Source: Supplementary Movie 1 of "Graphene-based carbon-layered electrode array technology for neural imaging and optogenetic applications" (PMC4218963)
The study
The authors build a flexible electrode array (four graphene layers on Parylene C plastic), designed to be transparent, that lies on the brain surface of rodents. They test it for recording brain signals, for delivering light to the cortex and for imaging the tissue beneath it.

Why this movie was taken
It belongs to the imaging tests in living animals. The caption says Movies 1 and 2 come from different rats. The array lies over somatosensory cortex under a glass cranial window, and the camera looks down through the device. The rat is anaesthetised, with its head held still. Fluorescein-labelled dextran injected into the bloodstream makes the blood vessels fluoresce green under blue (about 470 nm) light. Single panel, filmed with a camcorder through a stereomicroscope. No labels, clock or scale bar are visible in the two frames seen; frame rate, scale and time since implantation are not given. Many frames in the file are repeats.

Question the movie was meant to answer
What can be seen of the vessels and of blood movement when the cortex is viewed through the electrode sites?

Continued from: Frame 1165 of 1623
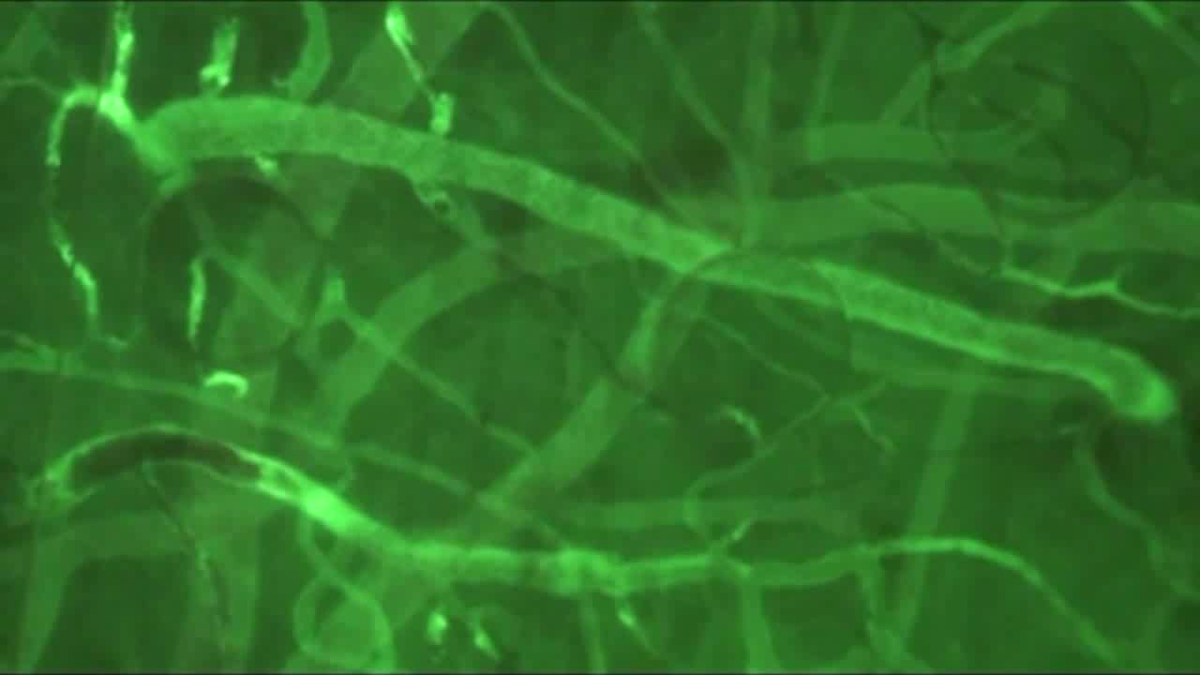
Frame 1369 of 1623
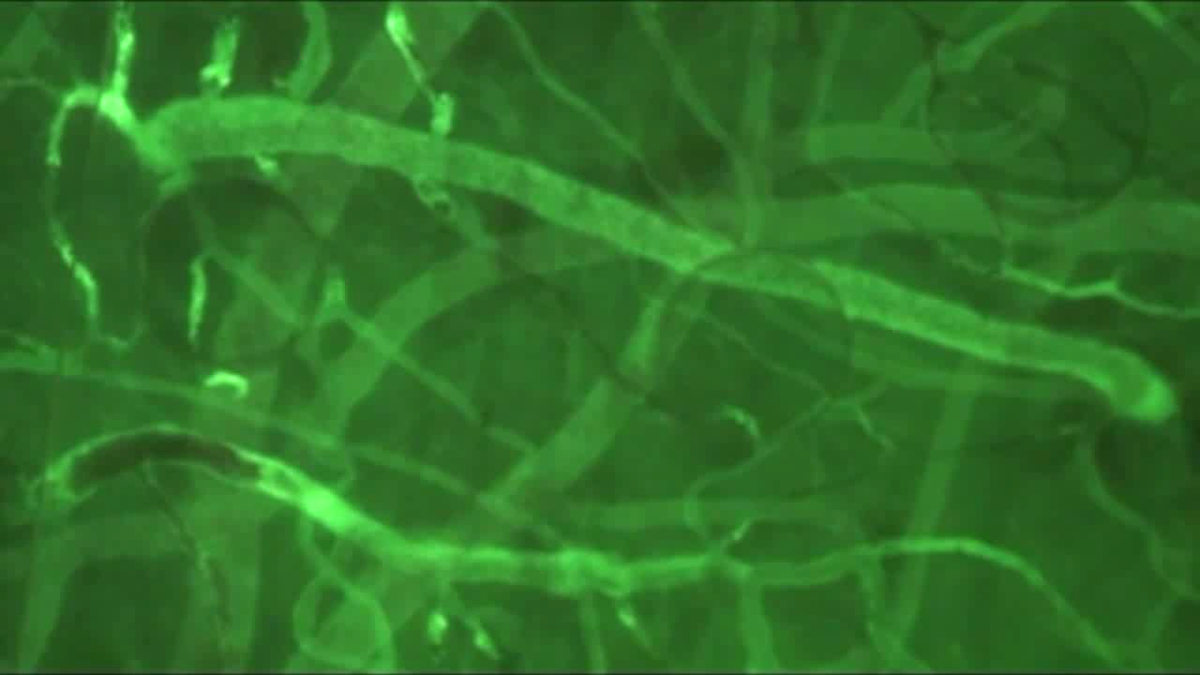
The circulation keeps its division through this longer interval: blood flows on in both large superficial vessels, while the core and the isolated plasma segments hold theirs. The upper vessel's grain travels about seven vessel widths toward the junction, roughly a tenth slower than over the earlier long intervals. Nothing in view explains so small a change, and calibre is constant. Darker patches are again clear in its middle stretch at the end, as expected when red cells arrive in uneven groups.

The lower vessel keeps sending blood into the loop and the short side branch while its core has not shifted. The rounded body beside the upper vessel looks softer again, but its outline fluctuates without displacement, so this is not evidence that it is dissolving. Fixed contents show stasis but not where or whether a lumen is blocked. The broad deeper vessels keep their calibre beneath the central site, with no visible dilation, constriction or dextran leakage.

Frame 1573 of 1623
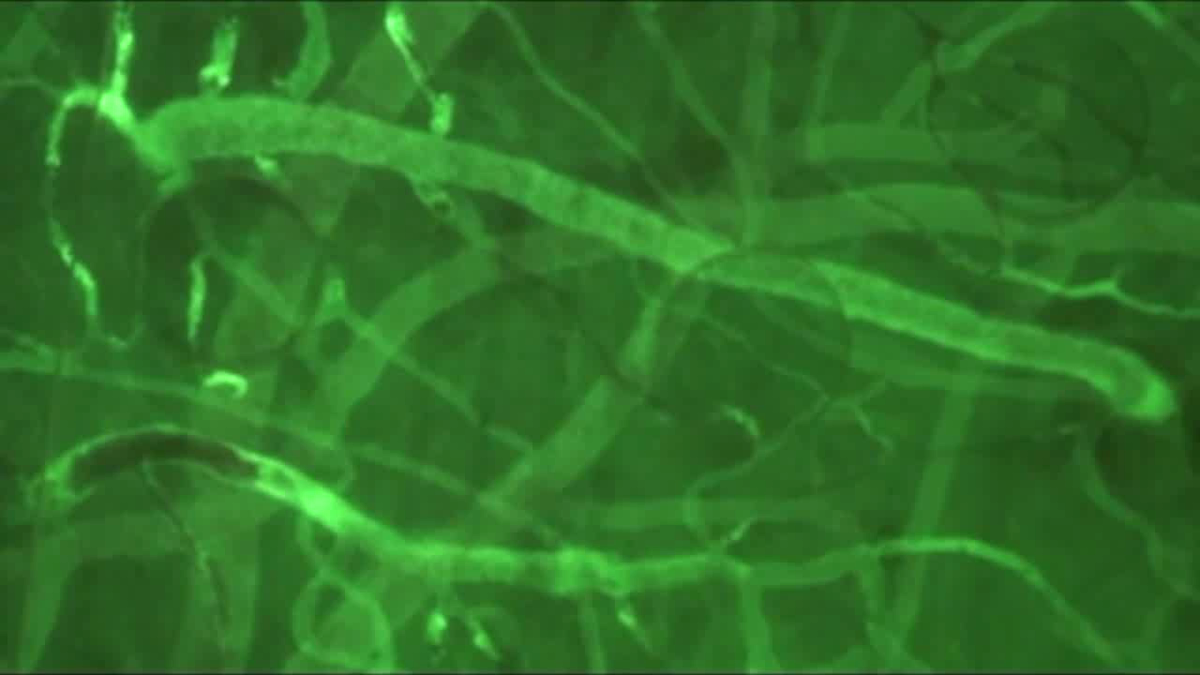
The circulation ends this interval as divided as before, with two flowing trunks beside stagnant segments. The long upper vessel carries its blood about seven more vessel widths toward the junction at unchanged calibre, and groups of red cells again appear as small dark patches in its middle stretch. Beside the junction, the inner edge of the plasma-rich strip sharpens and softens irregularly. Moving grain on both sides of that edge fits a boundary between two streams that shifts as cells pass, although compression also alters it.

In the lower vessel, blood still runs toward the dark core and leaves through the loop and the short side branch. The core itself, the rounded body in the upper vessel's short branch and the bright plasma segments around the electrode site have not moved. Stasis there has lasted nearly the whole movie, making a brief pause in flow unlikely, though its cause and onset remain unknown. No dextran visibly leaks.

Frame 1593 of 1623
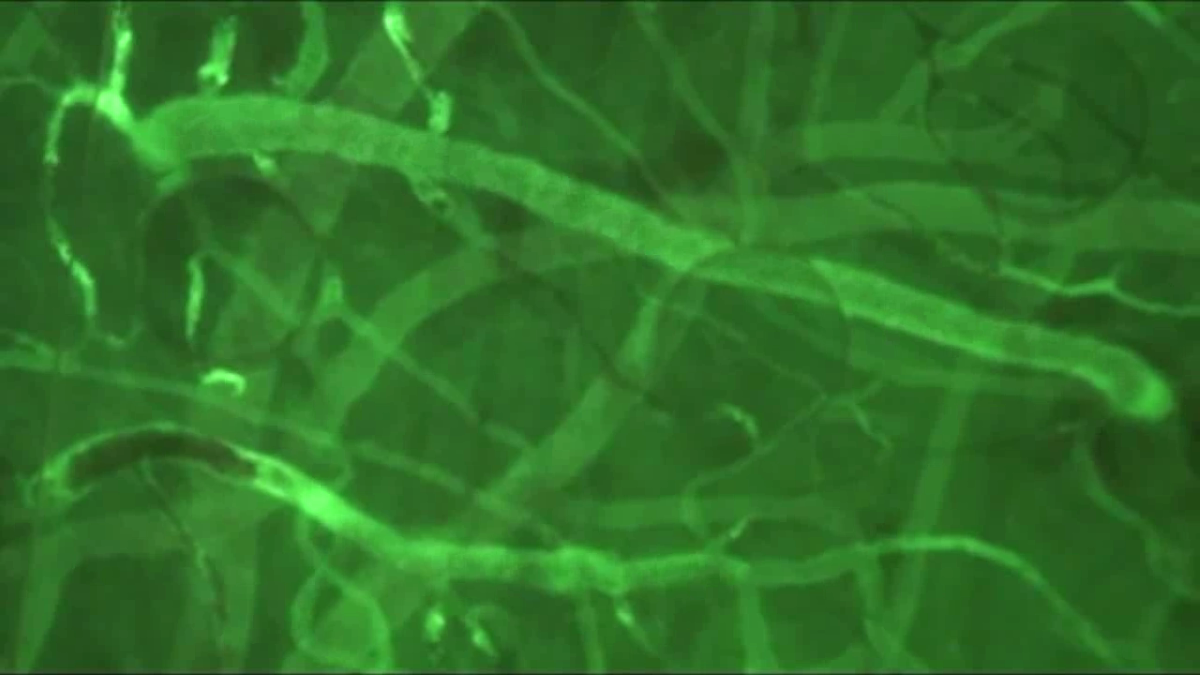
Blood keeps moving in both trunks over this short interval, and nothing switches between flow and stasis. The upper vessel's grain advances toward the junction by about three quarters of its width, carrying the small dark patches of its middle stretch with it. The lower vessel's grain advances toward the dark core by most of its own, smaller width. Each pattern moves as a whole along its vessel, which compression would not produce.

Near the junction the lumen keeps a brighter margin along the same wall. The tributary upstream can supply that plasma-rich stream, so the still, bright branches at the junction need not feed it; blood is arriving at the junction rather than leaving it along this vessel.

The dark core, the rounded body in the short branch and the plasma segments keep their places relative to the surrounding vessels. No vessel changes calibre or visibly leaks dextran.

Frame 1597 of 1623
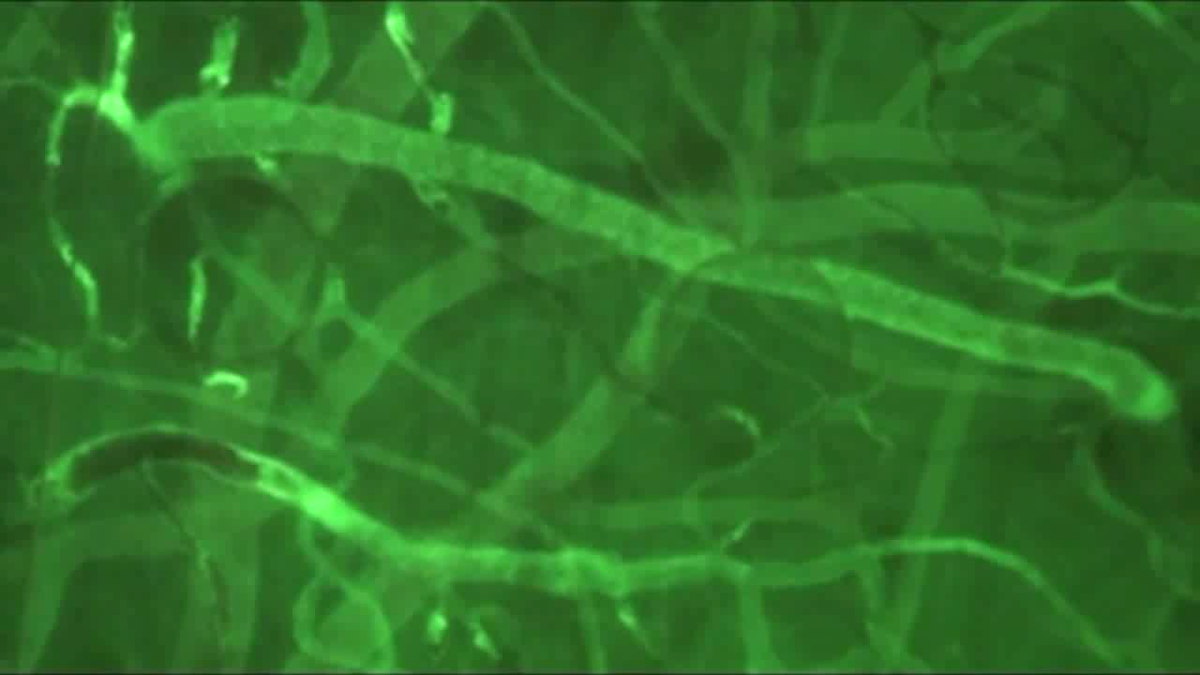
The circulation does not change state over these few frames, yet they are enough to see blood advance. The upper vessel's grain keeps its pattern and slides toward the junction by about a sixth of the vessel's width, and the lower vessel's grain slides toward its core by a smaller distance. Because the pattern survives so short a step, individual dark patches can be recognised at both moments. The whole field also jogs slightly, all depths together, so only movement relative to the vessel walls counts as flow.

The lower vessel's dark core keeps its length, its thin plasma sheath and its boundary. Just beyond that boundary, a small darker island stays ringed by bright plasma. It is probably a small clump of red cells beside the main mass, sheltered because the moving blood turns into the loop before reaching it. The plasma segments near the electrode site also keep their ends, so stasis persists without visible dextran leakage.

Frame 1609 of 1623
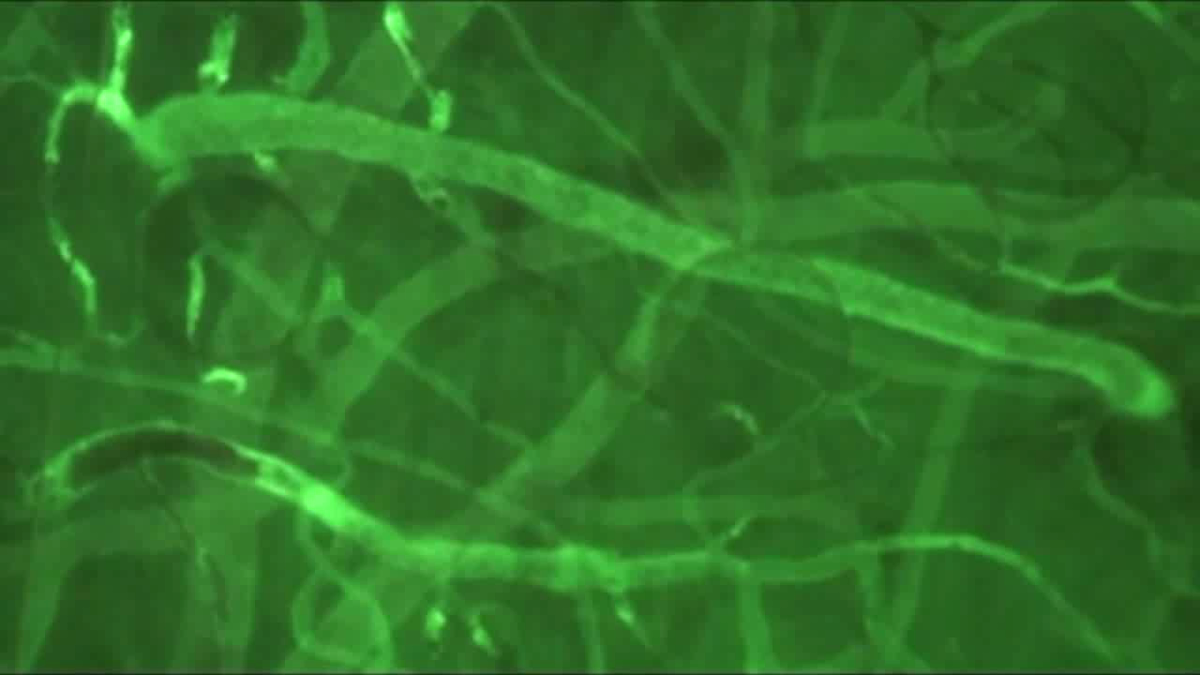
Blood enters the long upper vessel at its blunt far end and moves away from it. Over these frames the grain along the vessel shifts by about half a width toward the junction. With no inlet visible on the surface, the vessel probably rises from the tissue at that end and turns to run along the surface. The bright cap keeps its place while darker, cell-rich blood curves past its inner side, so it could be a plasma-rich layer lining the outside of the turn. Plasma trapped in a corner would look similar.

Beside the junction, the strip's inner edge is less distinct for the moment, probably because the streams fluctuate, though compression could also smooth it. The lower vessel's grain also advances by about half its width toward the core. The whole field shifts slightly, all depths together, but the plasma segments, the dark core and its ringed island keep their positions relative to the vessels around them. No vessel changes calibre or visibly leaks dextran.

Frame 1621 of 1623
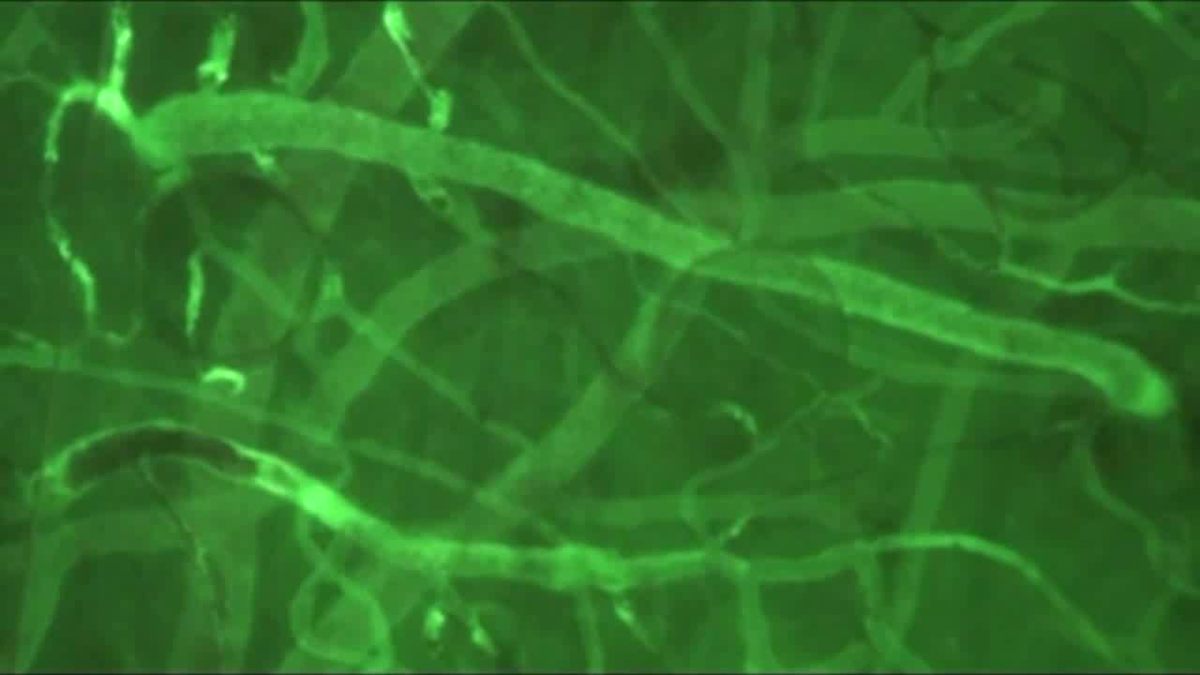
The circulation reaches the end of the movie still divided. Blood advances in the upper vessel toward the junction by nearly half a vessel width, and in the lower vessel by about two thirds of its own width toward the core, at constant calibre. The whole field shifts by up to about a tenth of the upper vessel's width in the final frames. Vessels at all depths move together, so this is movement of the preparation or camera rather than a vascular response.

The edges of static vessels sharpen slightly in the last frame, which points to compression. A fine dark thread leaving the stagnant core can be seen clearly. It could be a small branch packed with red cells and holding little dextran, although a crease in the device could look similar.

The core, its ringed island and the plasma segments keep their places relative to their surroundings, so none of these visibly reopens. Flow direction and relative speed can be read through the array; the cause of the stasis cannot.

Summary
The surface circulation of this rat's cortex stayed divided throughout: blood flowed in two superficial trunks while neighbouring segments held theirs. Dextran marks plasma and red cells exclude it, so groups of cells and plasma gaps make a grain that travels with the blood. In the long upper vessel this grain moved from the blunt far end toward the junction with the bright fine branches in every interval, at about two vessel widths per 50 frames and constant calibre. A side branch probably fed the plasma-rich strip along one wall, and the vessel probably emptied into a narrower one beneath the nearby electrode site. In the lower vessel, blood ran toward the dark core but turned off into a loop and a short side branch before it.

The core, the bright plasma segments and the rounded body beside the upper vessel did not move (frames 1–1621). A hair-thin vessel by the electrode site gained dextran from about frame 350 and lost it between about 695 and 755, so slow, intermittent exchange occurred there. Broad, deeper vessels were too blurred to judge. No vessel visibly dilated, constricted or leaked dextran. The whole field shifted slightly in the last 30 frames or so. The frame rate is not given, so speeds per second are unknown.

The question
The movie answers this largely yes for superficial vessels. Sharp vessels, finer branches and blurred deeper ones can be traced through the electrode sites with only modest dimming. Blood movement can also be followed: grain shifts together by about half a vessel width between frames 1 and 17, and again between 1597 and 1609, and its motion continues where the long vessel crosses the central site. Direction is clear in both trunks, in the loop and in the short side branch. Speed is measurable only relative to vessel size and frame number, and repeated frames make single steps uneven. Flow in the deeper vessels remains undetermined.

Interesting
1. The lower vessel holds a lasting dark core beyond its last visibly flowing outlet, and blood diverts into a loop just before it. A clot or packed red cells after surgery or implantation would fit. I am confident of the diversion and the stasis, but not of the cause. Labelled platelets and fibrin, followed over days and compared with a window without an array, would test this.

2. Two streams run side by side in the long vessel below its tributary, and the plasma-rich one moves faster. This is venule-like, with moderate confidence that the tributary feeds the strip. Fast line scans of labelled red cells in the branch, the strip and the narrow outflow vessel would test the route and show whether flow in matches flow out.

3. Fine superficial branches hold isolated plasma segments, while the hair-thin vessel near them changed its contents. They could be new or meningeal vessels with poor outflow, or capillaries stalled by the preparation. Confidence is good for stasis in the segments and low for origin. Imaging from implantation onward, with depth sections and a second dye injection, would show when they form and whether fresh plasma enters.

